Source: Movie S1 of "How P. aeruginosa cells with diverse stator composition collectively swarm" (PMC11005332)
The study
The flagellar motor of the bacterium Pseudomonas aeruginosa can be driven by two stator sets, MotAB and MotCD. The authors compare wild type with mutants that have only one set, asking how stator choice affects single cells and swarming.

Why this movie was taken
It is a sample recording used to score flagellum activity in a dense crowd. The strain is PA14 ΔmotAB, so only MotCD stators remain. A small tracer fraction (about 5% by volume) carries FliC T394C, a flagellin mutation that lets Alexa Fluor 488 maleimide label the filament. Bright signal is stained flagella; the many unlabelled neighbours are not visible. Cells came from the edge of a swarm and were placed between 0.55% agar and a coverslip. Single greyscale fluorescence panel, 100× objective. The stated protocol is 10 frames per second and a 133 µm wide field; whether this 100-frame file keeps that rate and full field is not stated. No clock or scale bar is visible.

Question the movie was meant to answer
Which labelled flagella are active during the recording and which are not?

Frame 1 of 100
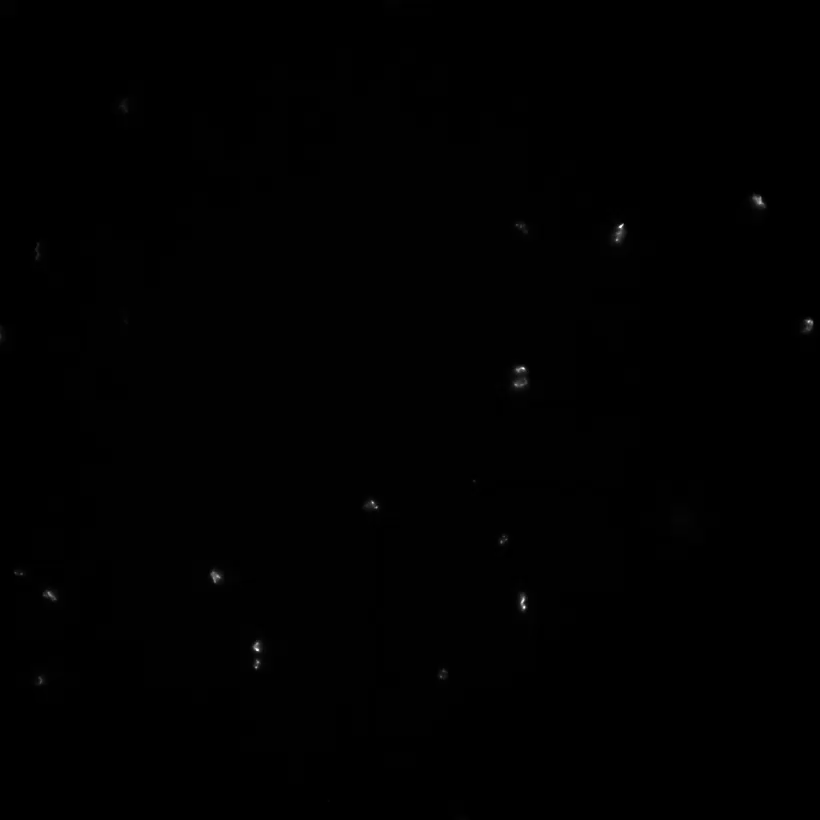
Each bright signal is the labelled flagellum of a P. aeruginosa tracer cell, packed among many unlabelled neighbours whose bodies and flagella are unseen. The species normally carries one polar flagellum, a helical FliC filament joined by a flexible hook to a rotary motor. Ion flow through stators bound around the rotor produces torque; one rotation sense pushes the cell and the other pulls it. Here only MotCD can drive the motor. In other work, MotCD is the set needed for swarming, and high c-di-GMP can disengage it through FlgZ. So a cell in the crowd may have its motor on or off, and the movie asks which.

Roughly twenty labelled flagella are scattered through the field, consistent with a sparse tracer fraction. One faint filament is stretched out with its helical waves resolved, so it was nearly still during this exposure. Most others are compact, kinked or clumped, some as two close patches. These could be filaments folded against or wrapped around the cell body, seen end-on, or blurred by rotation; the paired patches might also be adjacent or dividing cells. Shape alone cannot score activity: a spinning filament should change form between frames, while an idle one should hold its shape.

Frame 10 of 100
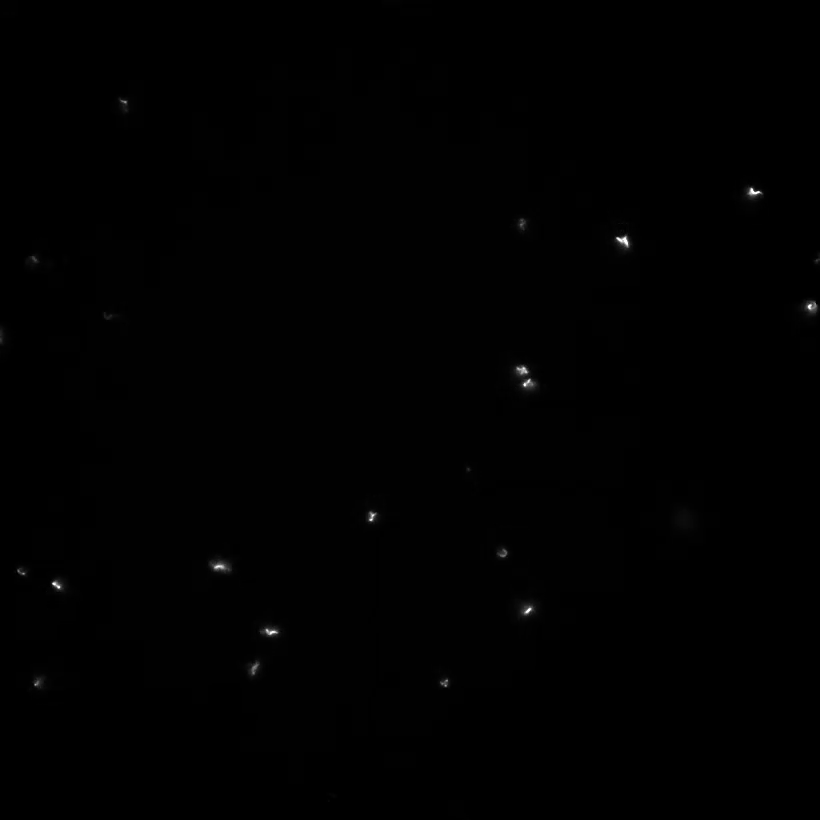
Most of these labelled flagella are probably active: MotCD alone seems to keep their motors turning, since most resolvable filaments change form within a frame or two. The cell near the centre shows two spots, then a ring, a hook and two spots again, as expected if a helical filament is viewed from changing angles or coils against the body. In the close pair of bright cells above and to its right, the upper filament passes through arc, bar and wave while its partner stays compact, so they behave independently. A fainter cell below that pair runs through line, hook and clump, then rounds into a small crescent in the latest frame. The lower-left pair moves apart, from about 3 to 6 µm (if the full field is kept), favouring separate cells over a dividing one.

Not every motor can be called active. The two-spotted flagellum near the left edge changes only slowly, and the upper-left one is too dim to score until it resolves into a bend.

The cells shift only a few micrometres at most, so neighbours probably block swimming while the motors run. Jostling by the crowd could add to the reshaping. At the stated rate, sampling is probably too slow to give rotation speed. The stretched filament noted earlier soon became compact, so its stillness was not lasting inactivity.

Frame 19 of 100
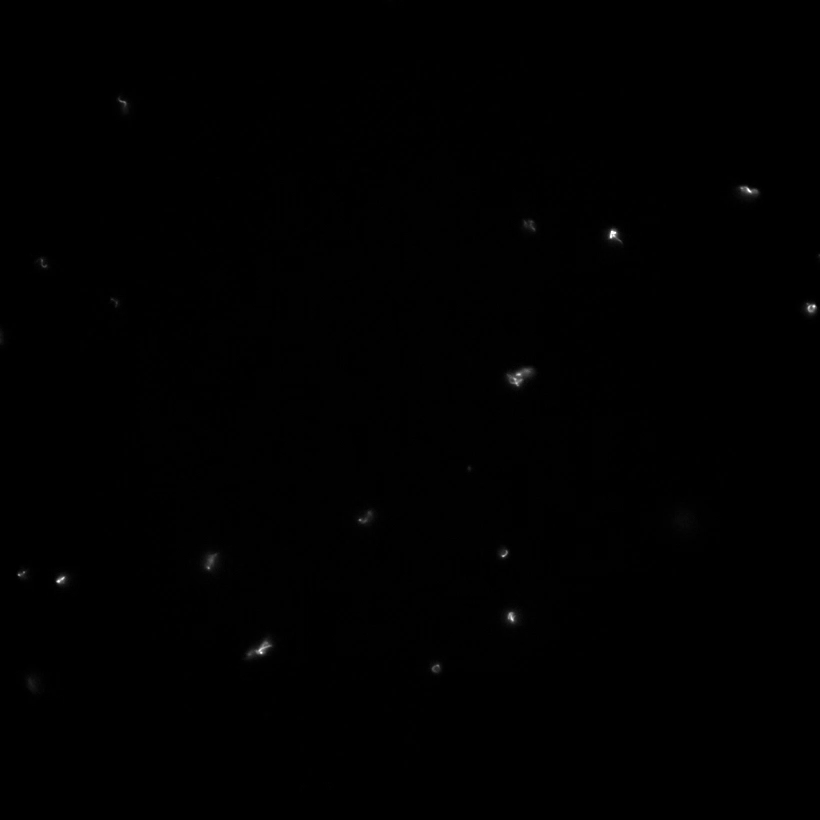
The crowd now separates into probably running motors and three candidates for idle ones. The bent filament nearest the upper-left corner keeps nearly the same wave and position. The flagellum that rounded into a crescent below and to the right of the central cell stays in place as a partial ring; it was reshaping just before, so its motor may have paused rather than failed. Near the left edge, a flagellum becomes a short two-lobed bar and keeps it from frame 13 onward. Yet a filament wrapped around its cell or seen end-on could turn with little visible change, so the crescent and the short bar are the less certain calls.

By contrast, the bright filament at upper right of the close central pair runs through V, line, loop and wave while barely travelling, which suggests torque without free swimming. Within the central pair, the filaments overlap, separate briefly, then overlap again. Another two cells at the lower left draw together until their flagella overlap. Crowd motion or their own thrust could have moved them. The lowest-left filament blurs, probably leaving the focal plane, and cannot be scored now.

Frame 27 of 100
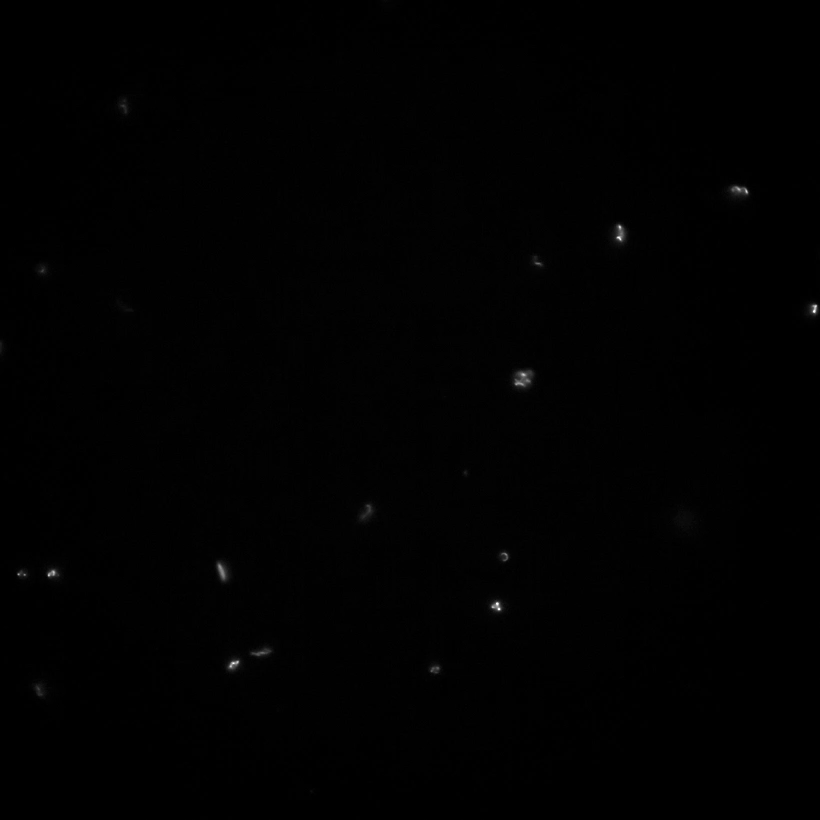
At least one motor now appears to drive an extended flagellum. The lower-left cell's filament passes through compact and Y-like forms while shifting a few micrometres, then becomes a smooth, straight rod in the latest frames. A helix spinning fast within one exposure would blur into such a rod, although this is an inference and defocus could also smooth its waves. Below it, the overlapping pair separates into one compact flagellum and one elongated, faintly wavy one. Self-propulsion or pushing by unseen neighbours could have parted them. The fastest traveller is the faint cell above the central pair, which moves about 6 µm toward that pair in under a second (if the full field is kept and at the stated rate) as its filament keeps reshaping, so thrust or crowd flow can still carry a cell.

The upper-left filament holds its bend for most of the interval, then dims and changes form within one frame. That weakens my earlier idle call: its motor may have restarted, or the filament may have tilted or left focus. The crescent opens into a broken ring early on, then stays almost fixed, so it remains the better idle candidate. The cell just below it runs through line, crescent, ring and spots, so the two neighbours differ despite sharing much the same crowd. The two-lobed bar at the left edge opens into a ring and reshapes, so its hold was temporary.

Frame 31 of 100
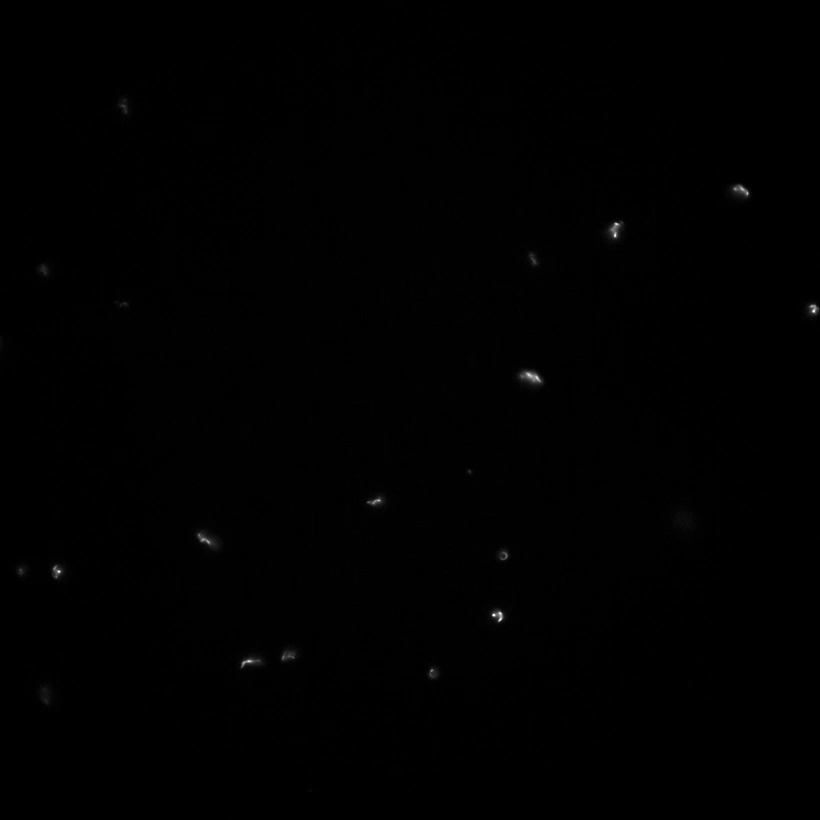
At least one cell with a changing flagellum now also travels, while its neighbours show that the crowd itself may carry cells. The cell whose filament looked like a smooth rod shifts steadily away from the pair below it, about 5–6 µm if the full field is kept, and its filament turns through compact, bar-like and kinked forms. That fits MotCD-driven thrust, although flow could contribute. The rod was brief, so it cannot show sustained fast spinning.

The pair below drifts together a few micrometres in a different direction, and the two filaments swap elongated and compact forms. Their shared path points to local crowd flow, while the independent reshaping suggests each motor is running.

The crescent stays in place as a broken ring, strengthening the idle call, whereas its neighbour keeps rearranging its spots and arcs. The dim upper-left filament has also held its new form throughout, so my suggested restart now looks less likely than a tilt or focus change.

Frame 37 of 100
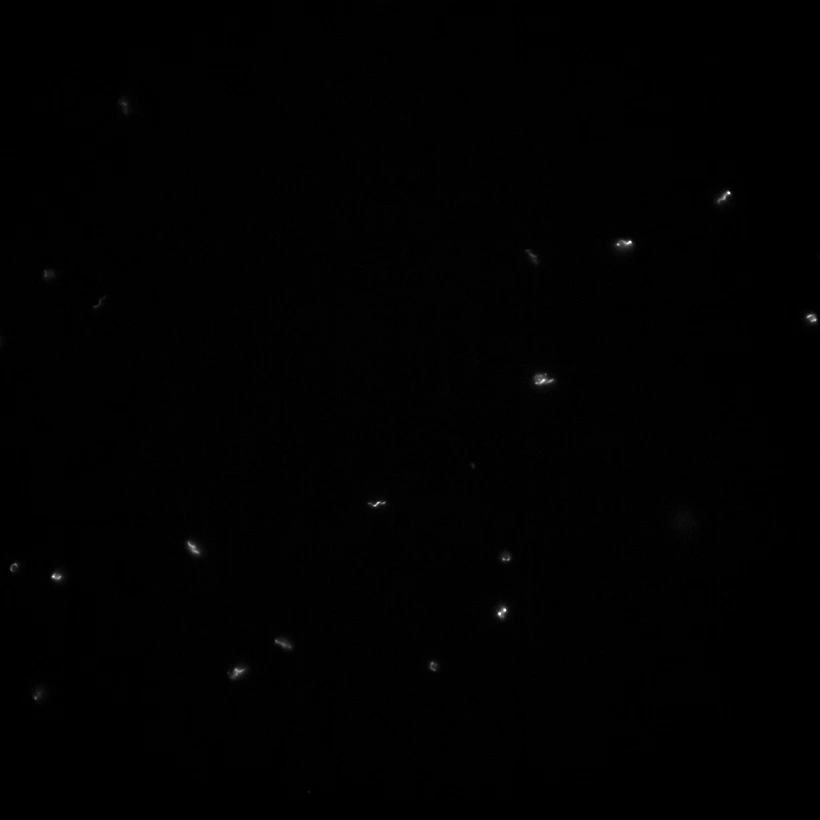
Running motors remain the best reading for most cells, and two flagella show that helix and compact clump are views or states of one moving filament. In the bright cell above the central pair, the flagellum resolves into a crisp wave, shortens to a clump, then lies nearly crosswise to its earlier axis, while the cell shifts only about 2–3 µm (if the full field is kept). Its upper-right neighbour is also crisp for one frame, then kinks. Both helices probably turned little during that exposure; a slow phase or better focus could explain it, so a sharp wave does not mean a stopped motor.

The lower-left pair now diverges, which weakens my shared-flow explanation. One member instead moves roughly parallel with the formerly rod-like cell, so local flow may carry those two.

The dim upper-left filament loses its upper lobe in a single small step at frame 34, then holds the new form without moving. It is still the stronger idle candidate; a slight tilt or nudge fits one step better than a running motor. The crescent stays put but ends as a lower arc with two spots, so its idle call is less secure: it may have tilted or turned.

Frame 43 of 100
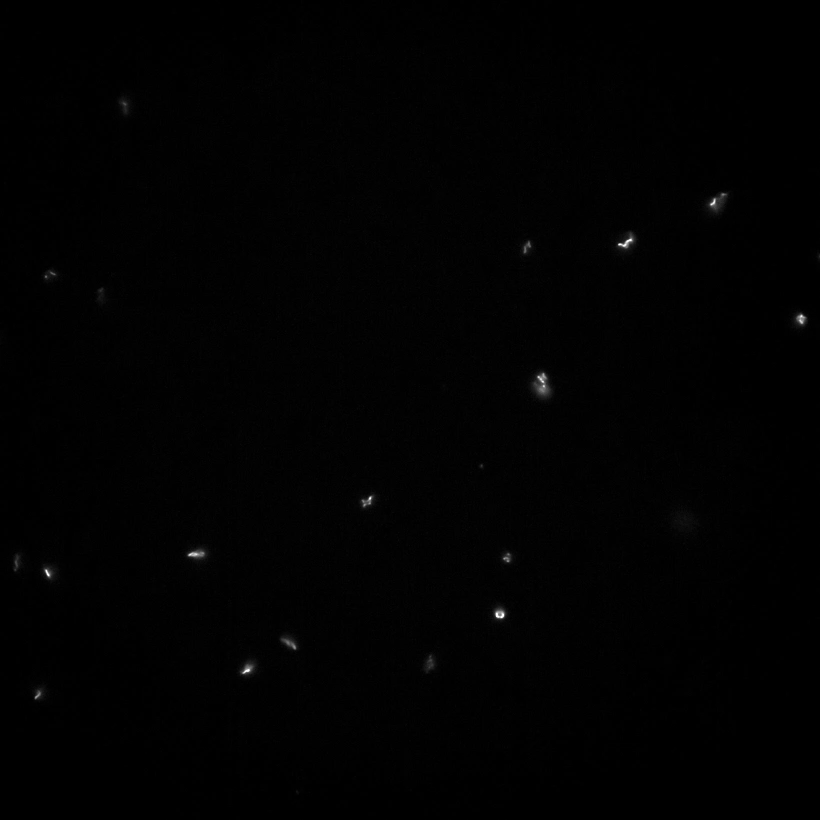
MotCD-driven flagella now appear to switch between turning and pausing, so activity may be a matter of moments as well as of which cell. The bright filament above the central pair keeps its crosswise wave for one frame, passes through a Y and a loop, then holds nearly the same crisp zigzag for the last three frames, about 0.2–0.3 s at the stated rate. Its motor has probably paused or slowed, perhaps through a reversal or contact with a neighbour; matching rotation phase at each exposure is possible but less likely. Its upper-right neighbour holds a caret for two frames, reshapes, then smears into a smooth band while the zigzag stays sharp. A field-wide focus change therefore cannot explain that smear; rapid rotation or local tilt could.

Two compact flagella open out abruptly. At the far-left edge, a ring becomes a faint wavy filament between frames 39 and 40, and the dim flagellum at the lower centre, compact since about frame 5, stretches into a wave at frame 42. Tipping from end-on to side-on, or unwrapping from the body, would look like this. The dim upper-left flagellum remains fixed, strengthening its idle call. The former crescent stays put but ends as a three-lobed clump, so its idle call weakens further.

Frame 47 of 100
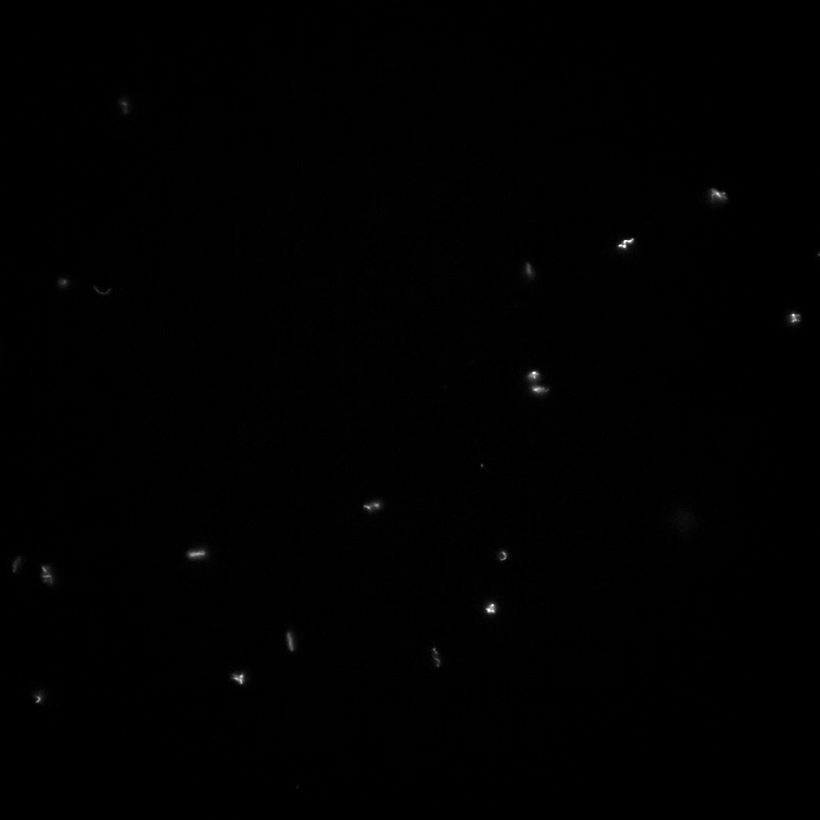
MotCD motors now appear to show both sustained turning and sustained pausing. The bright filament above the central pair keeps almost the same zigzag throughout, extending its pause to about 0.6 s at the stated rate, while its upper-right neighbour keeps reshaping. In contrast, one member of the lower-left pair becomes a smooth rod that lasts three frames and swings upright. Sharp filaments elsewhere rule out a field-wide blur, so fast spinning of an extended helix is the likelier reading, although local defocus remains possible.

The central pair's hazy lower partner resolves into a crisp wave, held for two frames before smearing, so it probably entered the focal plane and briefly turned little. The former crescent reopens from its clump into a nearly fixed C, which suggests intermittent activity or tilting of a wrapped filament rather than lasting idleness. The dim upper-left filament still does not change, remaining the best idle candidate. The faint cell above the pair moves about 3–4 µm (if the full field is kept) while reshaping, by thrust or crowd flow.

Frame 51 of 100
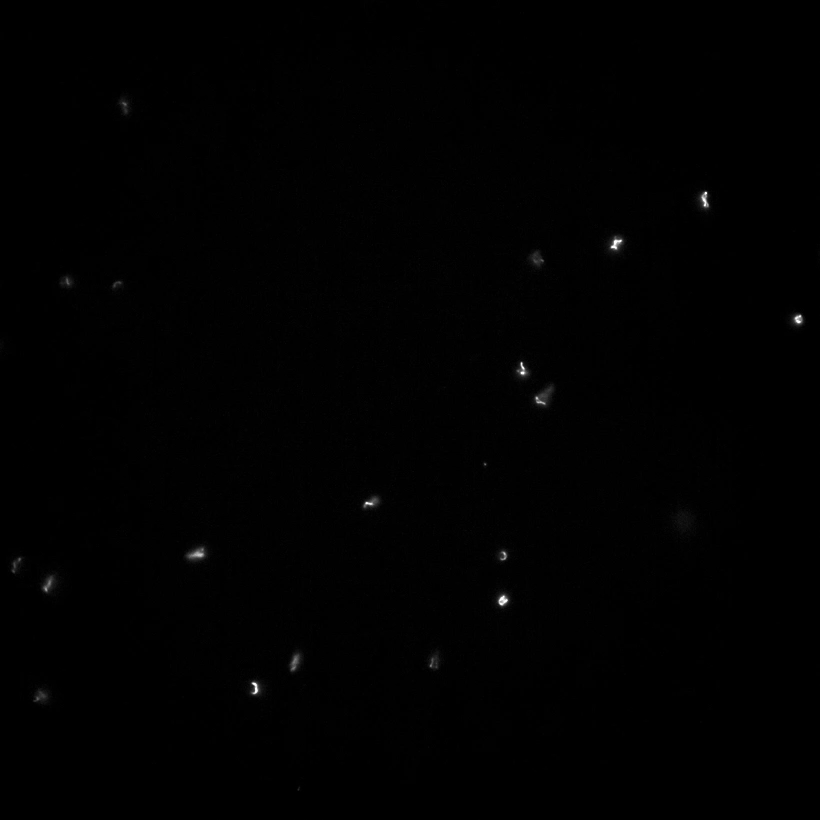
The long pause ends, so the zigzag filament's motor was stalled or slowed rather than permanently off: its wave survives one more frame, then becomes a clump, a kinked form and a Y-like form while the cell shifts only about 1–2 µm (if the full field is kept). The smooth rod at lower left also proves temporary. It lasts one more frame, then turns wavy, Y-shaped and smeared as its cell travels about 3 µm, consistent with a change in rotation or tilt.

The central pair separates from about 2.5 to 6 µm. Its lower filament passes from a crisp wave to a sharp V with a hazy fan beside it, probably because part of the filament swept sideways during the exposure while part stayed nearly still.

The former crescent keeps the same C throughout, although the cell below moves about 2 µm and keeps reshaping. That revives its idle call for this interval; a wrapped filament remains ambiguous. The upper-left filament is essentially unchanged and still the best idle candidate.

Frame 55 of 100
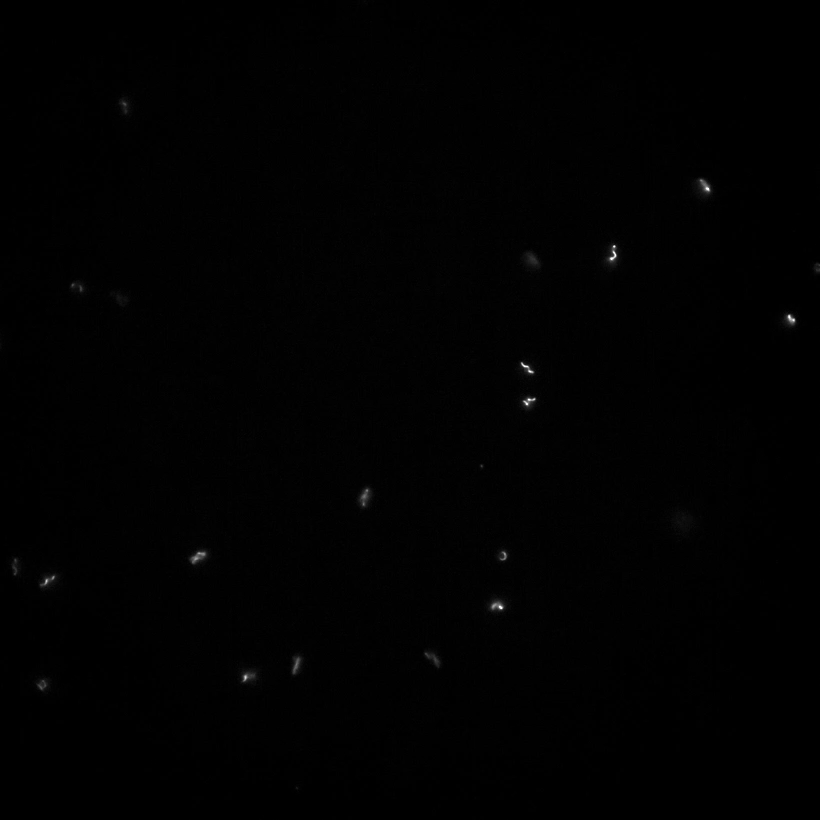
MotCD-driven flagella keep alternating between turning and brief holds. The bright filament above the central pair, which had resumed reshaping, goes from a clump to a crisp wave and then keeps nearly the same hooked form for two frames, so its motor has probably slowed or paused again. Recurrent short holds fit intermittent slowing, reversals or contact with neighbours better than permanent loss of torque.

The upper filament of the central pair shows a similar sharp wave twice, with an X-like form between. The X is probably two orientations caught in one exposure, so matching waves two frames apart need not mean a stopped motor. Its partner also becomes X-like, then Y-like, while shifting about 2 µm (if the full field is kept). The flagellum farther to the upper right becomes a bright spot with a hazy tail, from sweeping or local tilt.

The crescent and dim upper-left filament stay fixed, strengthening both idle calls, although a wrapped filament could still hide rotation.

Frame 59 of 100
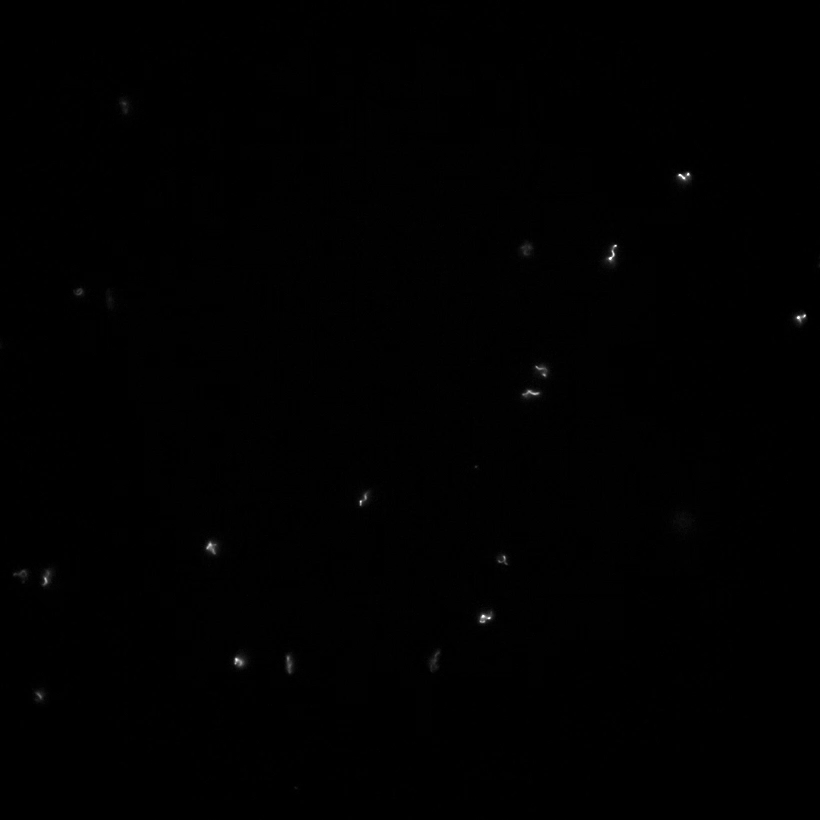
MotCD-driven motors are now divided between a lengthening hold and continued turning. The bright filament above the central pair keeps its hooked form throughout, with only slight straightening, so this second slow phase lasts at least 0.4 s at the stated rate. The central cell joins it: its blurred flagellum sharpens into a short zigzag that persists for four frames. Neighbours still reshape from frame to frame, so these look like local pauses, from motor slowing or mechanical contact, rather than a crowd-wide stop.

The upper-right cell's filament passes through ring, spot and V forms as the cell moves about 3–4 µm (if the full field is kept). At lower left, one flagellum stays rod-like in every frame, consistent with fast spinning, although defocus could also hide its waves.

The crescent gradually gains a short tail, then keeps that form. Tilting or partial unwrapping fits this better than steady rotation, so its idle call is weakened but not overturned. The upper-left filament remains unchanged.

